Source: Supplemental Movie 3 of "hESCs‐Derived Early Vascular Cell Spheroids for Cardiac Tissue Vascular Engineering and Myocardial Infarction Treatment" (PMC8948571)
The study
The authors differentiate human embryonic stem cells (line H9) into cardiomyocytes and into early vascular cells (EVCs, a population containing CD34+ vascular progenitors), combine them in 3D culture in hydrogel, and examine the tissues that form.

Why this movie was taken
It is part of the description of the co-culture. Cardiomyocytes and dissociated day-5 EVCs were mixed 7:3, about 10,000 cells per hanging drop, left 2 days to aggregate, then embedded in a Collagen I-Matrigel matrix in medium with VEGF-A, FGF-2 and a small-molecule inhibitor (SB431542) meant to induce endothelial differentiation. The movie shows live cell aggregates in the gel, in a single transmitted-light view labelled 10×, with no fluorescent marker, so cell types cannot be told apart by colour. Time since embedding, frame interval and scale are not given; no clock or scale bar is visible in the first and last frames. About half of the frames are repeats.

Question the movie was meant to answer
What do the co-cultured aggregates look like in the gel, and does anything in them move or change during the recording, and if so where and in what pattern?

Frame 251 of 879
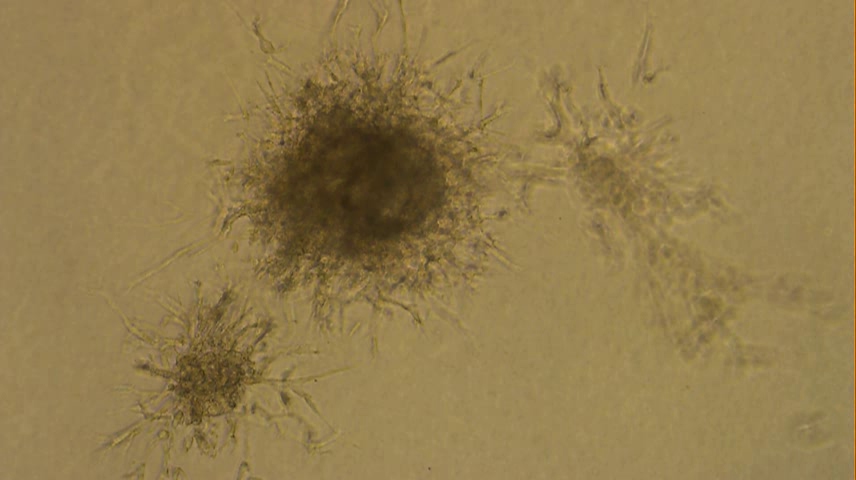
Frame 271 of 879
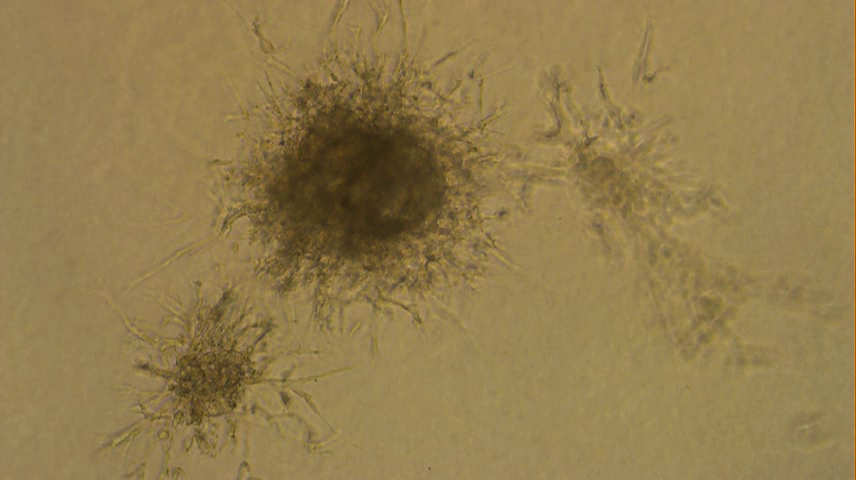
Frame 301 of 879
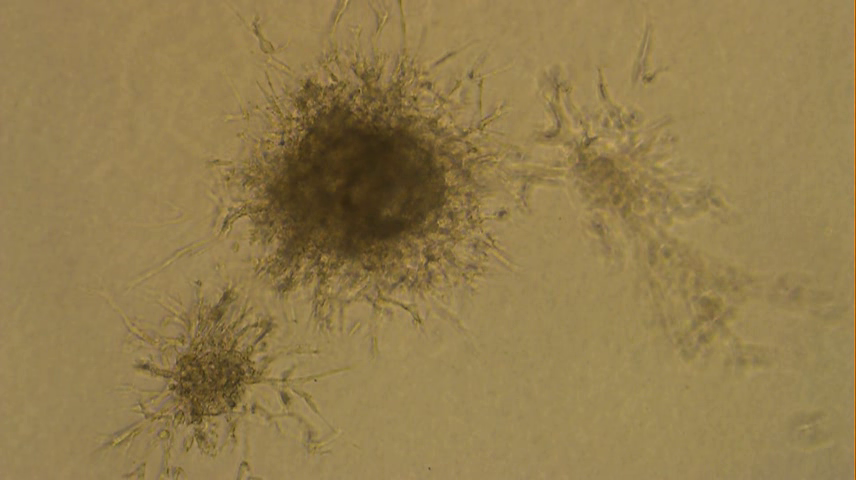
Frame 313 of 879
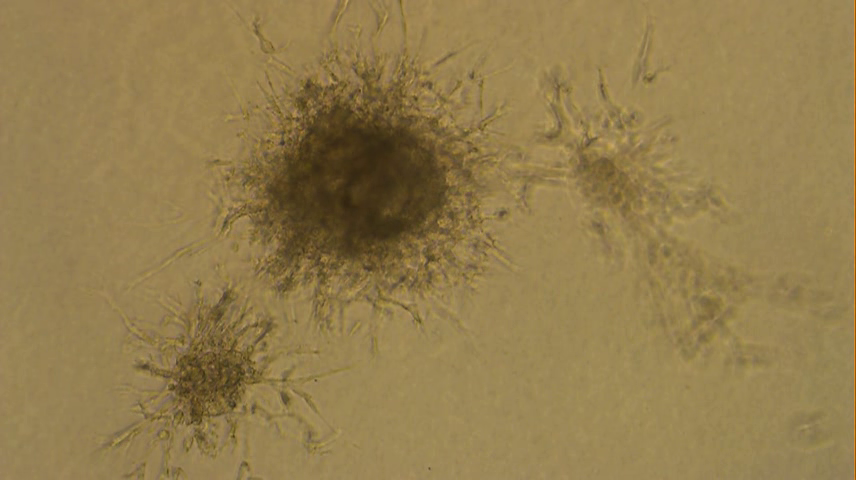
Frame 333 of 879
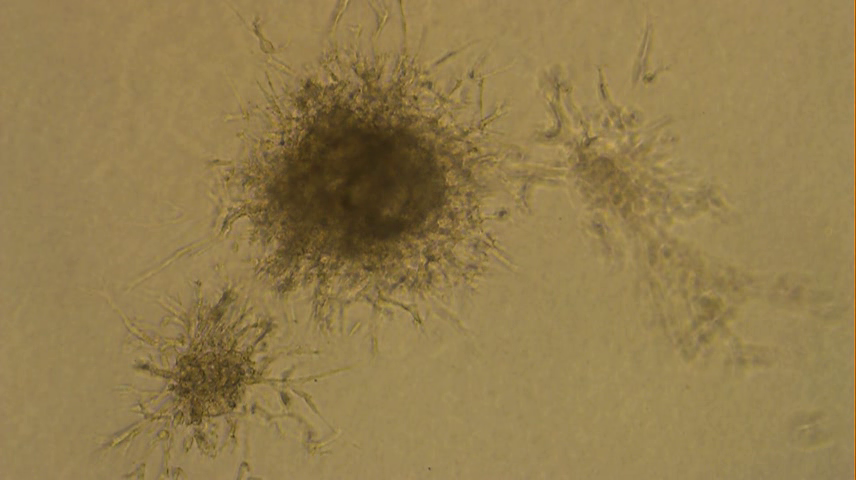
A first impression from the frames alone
The smaller aggregate and the unseen puller stay in a near-constant 1:1 order. Seen: the notes place smaller-aggregate peaks at 155, 297, 449, 601 and 739, and the faint outward shifts at 49, 195, 357, 645 and 791. Each shift after the first follows a smaller-aggregate beat, by 40, 60, 44 and 52 frames. By contrast, the looser head drifts against the smaller aggregate, from about 20 frames behind to about 36 ahead. Inference: the smaller aggregate and the outside source may be loosely phase-locked through gel or sprouts, with a long fixed delay, although the summary describes the bodies as not kept in step. The main alternative is two free rhythms with nearly equal periods (about 146 and 148 frames), which would hold their order by chance over so few cycles. The shifts are faint and rest on the notes, not on anything visible in the contact sheets.

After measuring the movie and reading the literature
Steady beat order, but locking is unproven
A small heart-cell cluster and an unseen neighbour below the picture take turns in a fixed order for five beats, but two independent clusters with nearly the same rate would often look like this over so short a film.

Whether the two bodies are coupled cannot be decided here. The tests that would decide it (many more cycles, a wider field, pacing or cutting) cannot be run on this movie, and those that can be run do not establish coupling.

What is seen: displacement tracking separates four sources, namely the large aggregate (4 beats), the looser head (7), the smaller aggregate (5) and a downward pull on the smaller aggregate from below the picture (6). In one pair in one movie, 5 of 5 small-aggregate beats (154, 297, 449, 602, 740) are followed by a pull before the next beat, with lags of 43, 58, 44, 43 and 52 frames. The first reader's gap near 500 is filled: subtracting another large-aggregate beat from the one at 491 leaves the pull pattern at 0.9 strength, against about zero at the peak of the control. This recovery matters, since without it phase consistency falls from 0.98 to 0.56. The first pull, at 49, has no visible partner beat in the file.

The pull is neither stage drift (0.29 px near the bottom edge, 0.06 px on the right) nor a contraction of the smaller aggregate, whose convergence is absent at the two pulls tested. That it comes from another beating aggregate is inferred.

Free running with matched rates explains the order. Independent simulated beats are as consistent in 21% of runs, and exhaustive shuffling of the real intervals in 34%. Lag changes are the size that independent jitter predicts, and intervals do not covary. The head slides past the smaller aggregate, from 20 frames behind to 36 ahead, despite visibly dragging its surroundings.

Measurements that lean the other way: long lags are followed by short ones (P about 0.04-0.08, post hoc); and if the true periods differed by 10 frames, so narrow a lag range would be rare (2-5%), so the close rate match carries the explanation. Power to detect a lock of this tightness is only 12% with five cycles. Coupling therefore stays possible, at about 0.1.

The paper reports only spontaneous beating; Figures 1-3, S2 and the captions show no timing between aggregates. No opened movie has a second pair. The nearest result opened is PMC8313529: human cardiac spheroids beat independently until mechanically coupled. What is left as new is one five-cycle description, most simply two similar free rhythms.

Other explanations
1. Loose mechanical or cellular phase-locking (about 0.1). For: constant order in 5 of 5 cycles; weakly restoring lags; matched rates; the pull does move the small aggregate. Against: no interval covariance; the head, whose displacement is larger, does not stay in step with the small aggregate. Five cycles give only 12% power to separate a lock of this jitter from drift; 20 would give about 98%, so the non-significant tests do not exclude it.

2. A shared environment setting similar rates without locking (about 0.06). Against: head intervals are 109-142 frames and the large aggregate's 179-323. Not testable further.

3. The pull is recoil or a second phase of the small aggregate's own beat (about 0.02). Against: the aggregate does not contract at the two pulls tested; the pull at 49 has no small beat in frames 1-55; the lag varies by 15 frames.

4. Stage movement or codec artefact (about 0.01). Against: spatially graded displacement, repeatable pattern, no match to keyframes.

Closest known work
Nearest, PMC8313529 (opened at passages): pairs of human cardiac spheroids. Uncompressed, they beat independently and one overtakes the other's phase; with a shared movable surface pressing both, they synchronise without direct contact. Same: separate human spheroids, mechanical coupling as candidate. Differs: compression probe, no gel or sprouts, clearly different native rates.

PMC5797104 (opened at passages): theory of mechanical entrainment, recounting Nitsan et al. (neonatal cells about 100 um apart on elastic gel synchronise phase and frequency; probe pacing takes about 15 min). Differs: single cells.

PMC3123623 (opened at passages): cardiomyocyte networks linked by fibroblasts synchronise and lose and regain synchrony, with delays of 11 ms or less through one or two fibroblasts. Differs: 2D chip and electrical link; the lag here is about a third of a cycle.

PMC8178324 (abstract only): synchrony inside contacting clusters.

Left as new: only the description that, in this one gel, one pair of rate-matched sources kept its order for five cycles while another neighbour drifted. Locking would be new for this preparation, within the searches made, but is unproven.

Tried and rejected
- Convergence-point fits for the off-field source were unstable, so only its direction (down, beyond the lower edge) is claimed.
- Treating the pull near 500 as absent was rejected after subtracting large-aggregate beats; without it R is 0.56, through a false double-length cycle.
- Interval correlation and interval shuffling gave no evidence of coupling.
- The lag-alternation test leaned towards restoring but did not hold below 0.05 in every version.
- A search for a small beat before the first pull found none in the file.
- Three other movies were opened to look for comparable pairs; none was found.

